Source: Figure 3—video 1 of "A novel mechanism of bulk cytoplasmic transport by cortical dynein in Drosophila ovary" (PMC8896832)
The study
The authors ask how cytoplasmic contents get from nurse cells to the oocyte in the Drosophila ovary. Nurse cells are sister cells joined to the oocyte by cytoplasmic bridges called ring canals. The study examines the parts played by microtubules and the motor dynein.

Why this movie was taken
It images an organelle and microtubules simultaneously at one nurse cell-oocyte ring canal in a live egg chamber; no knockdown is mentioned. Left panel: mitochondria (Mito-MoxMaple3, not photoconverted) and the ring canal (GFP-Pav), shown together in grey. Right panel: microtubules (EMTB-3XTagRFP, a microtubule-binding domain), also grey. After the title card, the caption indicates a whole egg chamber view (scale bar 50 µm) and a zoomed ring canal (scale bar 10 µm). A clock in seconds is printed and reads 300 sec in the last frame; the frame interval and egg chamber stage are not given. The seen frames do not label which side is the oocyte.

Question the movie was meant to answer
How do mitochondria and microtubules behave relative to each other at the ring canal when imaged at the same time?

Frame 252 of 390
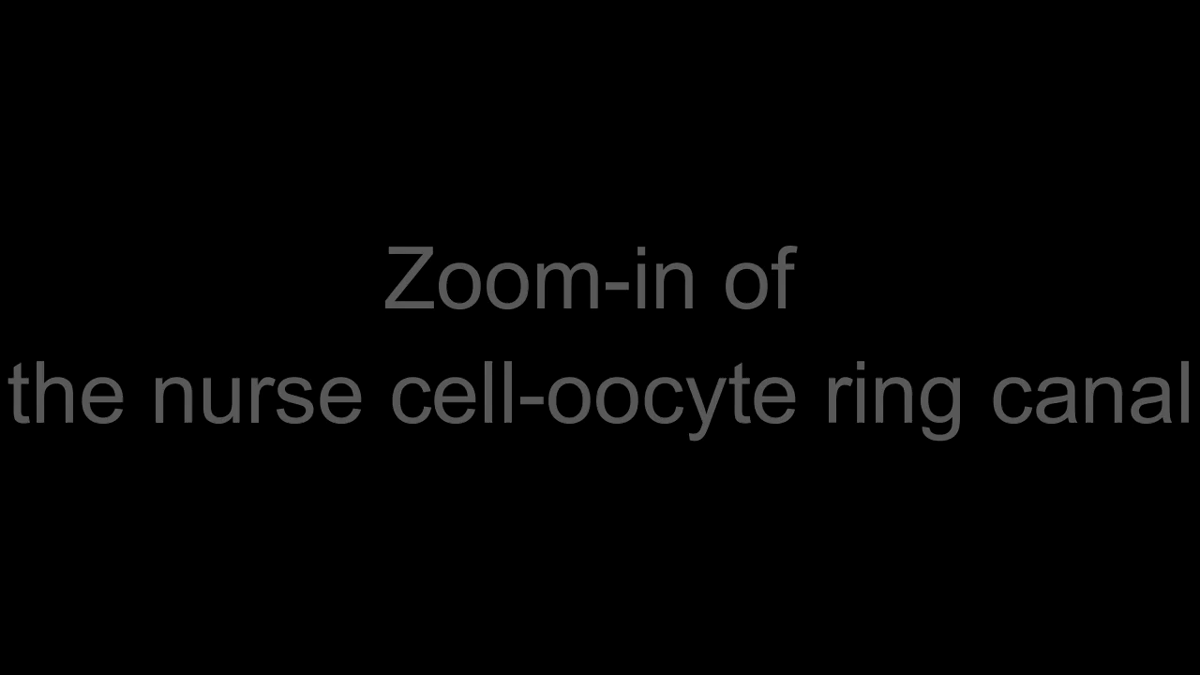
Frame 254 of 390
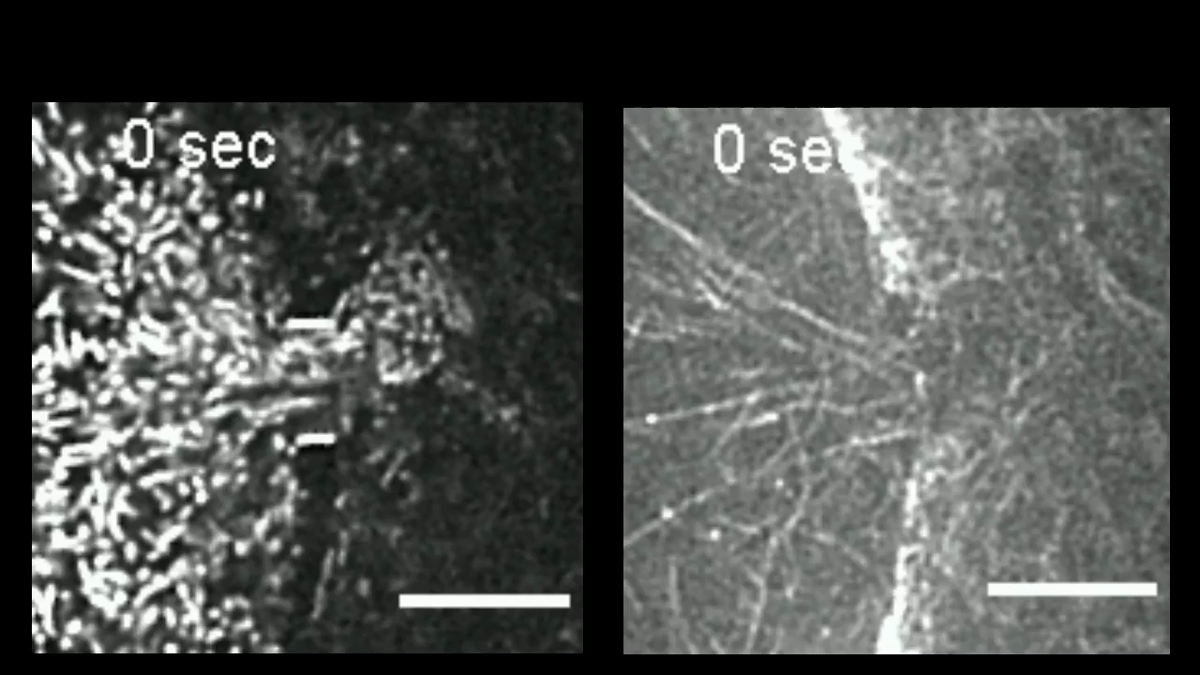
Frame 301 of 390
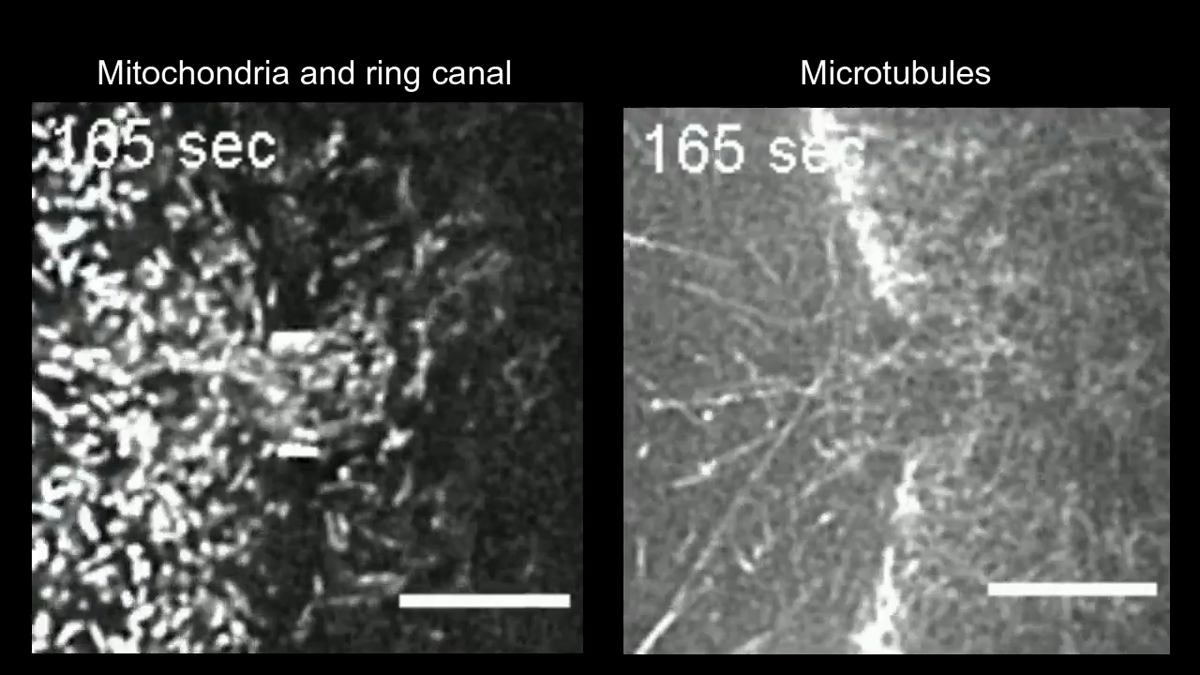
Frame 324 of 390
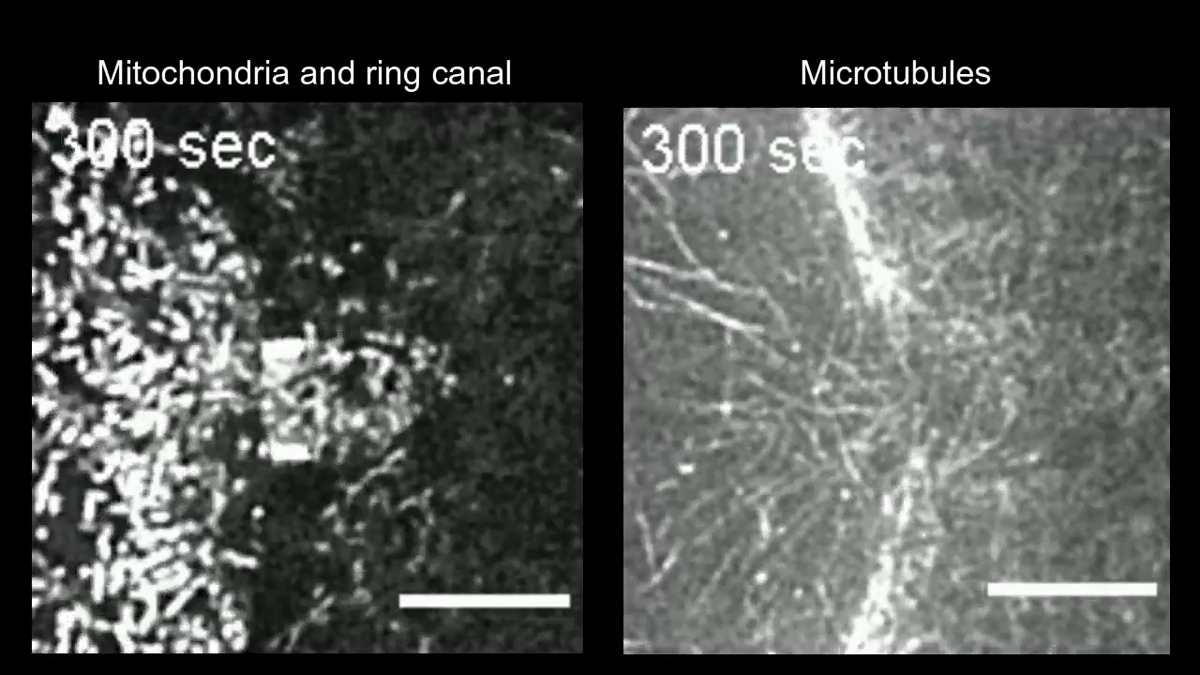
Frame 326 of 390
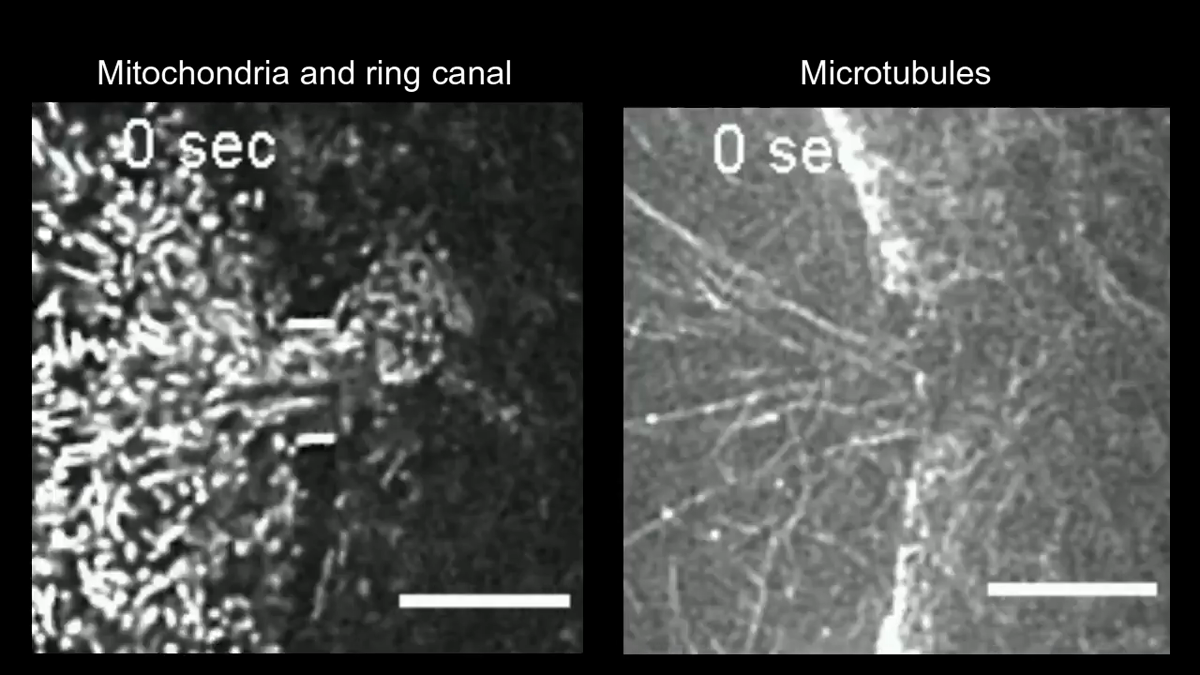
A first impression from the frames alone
Inflow of mitochondria is a bout, fast then nearly stopped, without an obstruction. Seen: mitochondria in the opening drift into the oocyte at about 0.03-0.05 µm/s until about 165 s, then at about a third of that, with no measurable net drift after about 270 s, although mitochondria still fill the opening. Established: transport at this stage is usually described as continuous and slow. Inference: the driver (sliding filaments, flow or motor engagement) may work intermittently at a single canal, possibly in step with reorganisation of the local microtubule array. The main alternative is a focal shift toward the canal wall, because one rim thickens and haze fills the opening late on.

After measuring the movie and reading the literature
Flow into a fly egg briefly stalls
In one filmed bridge between a nurse cell and a fly egg cell, mitochondria flowed inward for over four minutes and then stalled in the imaged plane for about the last 35 seconds, while mitochondria and microtubules at the nurse-cell entrance shifted slightly backward; one short single-plane movie cannot show whether the whole flow paused.

What cannot be tested comes first: this is one optical plane of one canal, 300 s long, and the stall is its last 35 s. Total flux, a restart and the cause are out of reach, and 0 of 3 other measured canals stalled. The evidence is one event, 3 of 26 five-second pairs.

Nurse cells feed the fly oocyte through ring canals. The source paper attributes this to gliding microtubules dragging cytoplasm along. Here mitochondria move inward through the canal at 0.056 µm/s at first, with a value that depends on lag, and then steadily at about 0.03 from 110 to 260 s. The reported drop to one third at 165 s is not seen in the canal (no trend, rho -0.08, n = 13). Just inside the oocyte the mean does fall, from 0.042 to 0.016. After about 260 s drift in the canal reads zero, while slow motion persists inside.

I first judged this stop to be mainly an effect of focus. The focus does shift: the rims thicken and the gap narrows, and over the whole movie speed correlates with gap (rho 0.62). Stationary wall signal also lowers measured speed. But the direct tests went against that reading. Rim thickness and gap do not step when flow stalls; the upper rim is thickest while flow continues; static signal in the canal does not rise further; and late haze or static signal added to moving frames leaves 0.016-0.028 µm/s, not zero.

The strongest evidence is outside the canal. In unregistered images, mitochondria at the nurse-cell mouth move backward at 0.024 µm/s, and microtubules at 0.020, while rims and cortex are nearly still. At 10 s lag these are weaker, 0.006 and 0.012. A local halt with slight backflow is therefore more likely than not, at about 60%. A plane sampling slower fluid near the wall remains the main rival.

'Bout' is too strong, since no restart was recorded. A general pause of the driver is not supported: nurse-cell microtubule speeds are unchanged. Microtubules shifting back with mitochondria at the mouth fits shared flow, but which moves which is inference.

Two bright-field canals vary but stay inward, and another mitochondrial canal flows for 300 s. The paper pools speeds and its estimate assumes sustained flow; the figures opened show no time course. Searches found no report of stalls. Fast z-stacks for an hour would settle it.

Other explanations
1. Focal shift toward the canal wall, about 30%. For: rims thicken, gap narrows, nucleus section shrinks, and static signal does bias speed down. Against: no step in any focus measure at the stall, no further rise in static signal, and the injected wall signal alone cannot give zero; wall haze does not lie over the mouth, where motion reverses. A plane that samples slower fluid near the wall is not excluded; only z-stacks can test this.

2. Sample settling or pressure change after mounting, about 10%. For: sideways rim movement and fastest inflow coincide early. Against: in Figure 2-video 8 the rim moves about 50 px, roughly 2.6 µm, and inflow continues; at the stall the rim and cortex are nearly still.

3. The nurse-cell microtubule driver pauses as a whole. Not supported: median tile speeds of nurse-cell microtubules are 0.041, 0.042, 0.047, 0.033, 0.045 µm/s by minute. A local change at the mouth is possible, since microtubules there shift back with the mitochondria; whether they drive or are carried is untested.

4. Obstruction: none visible; mitochondria fill the canal.

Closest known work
PMC8896832 (source, opened): nearest. Same canals, same mitochondrial label, inward bulk movement; differs in pooling speeds and assuming sustained flow. PMC13622435 (opened at selected passages): unsteady streaming with traveling waves, but inside the stage 10B oocyte. PMC5125753 (abstract opening only): dynein-dependent particle motion near the stage 9 oocyte anterior, not canal flux. Left as new: a brief in-plane stall with backward shift at the mouth, 1 event in 1 canal. Six searches of open titles and abstracts found no report of it; this is a limited search.

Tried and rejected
My first reading (stop mostly a focus artefact): rejected after checks. The fivefold drop in a check used a pattern that included late mitochondria, so it overstated the bias. The fall to one third at 165 s in the canal: rejected. Oocyte nucleus appearing as evidence of focal shift: it seemed so in the mitochondria panel but it is present throughout in the microtubule panel. Single-object matching: noisy, though it agrees on late slowing (0.035 ± 0.013 to 0.008 ± 0.005 in the canal). In-canal microtubule speed: correlations read near zero throughout, so coupling inside the canal cannot be tested. Figure 2-video 9: unusable.

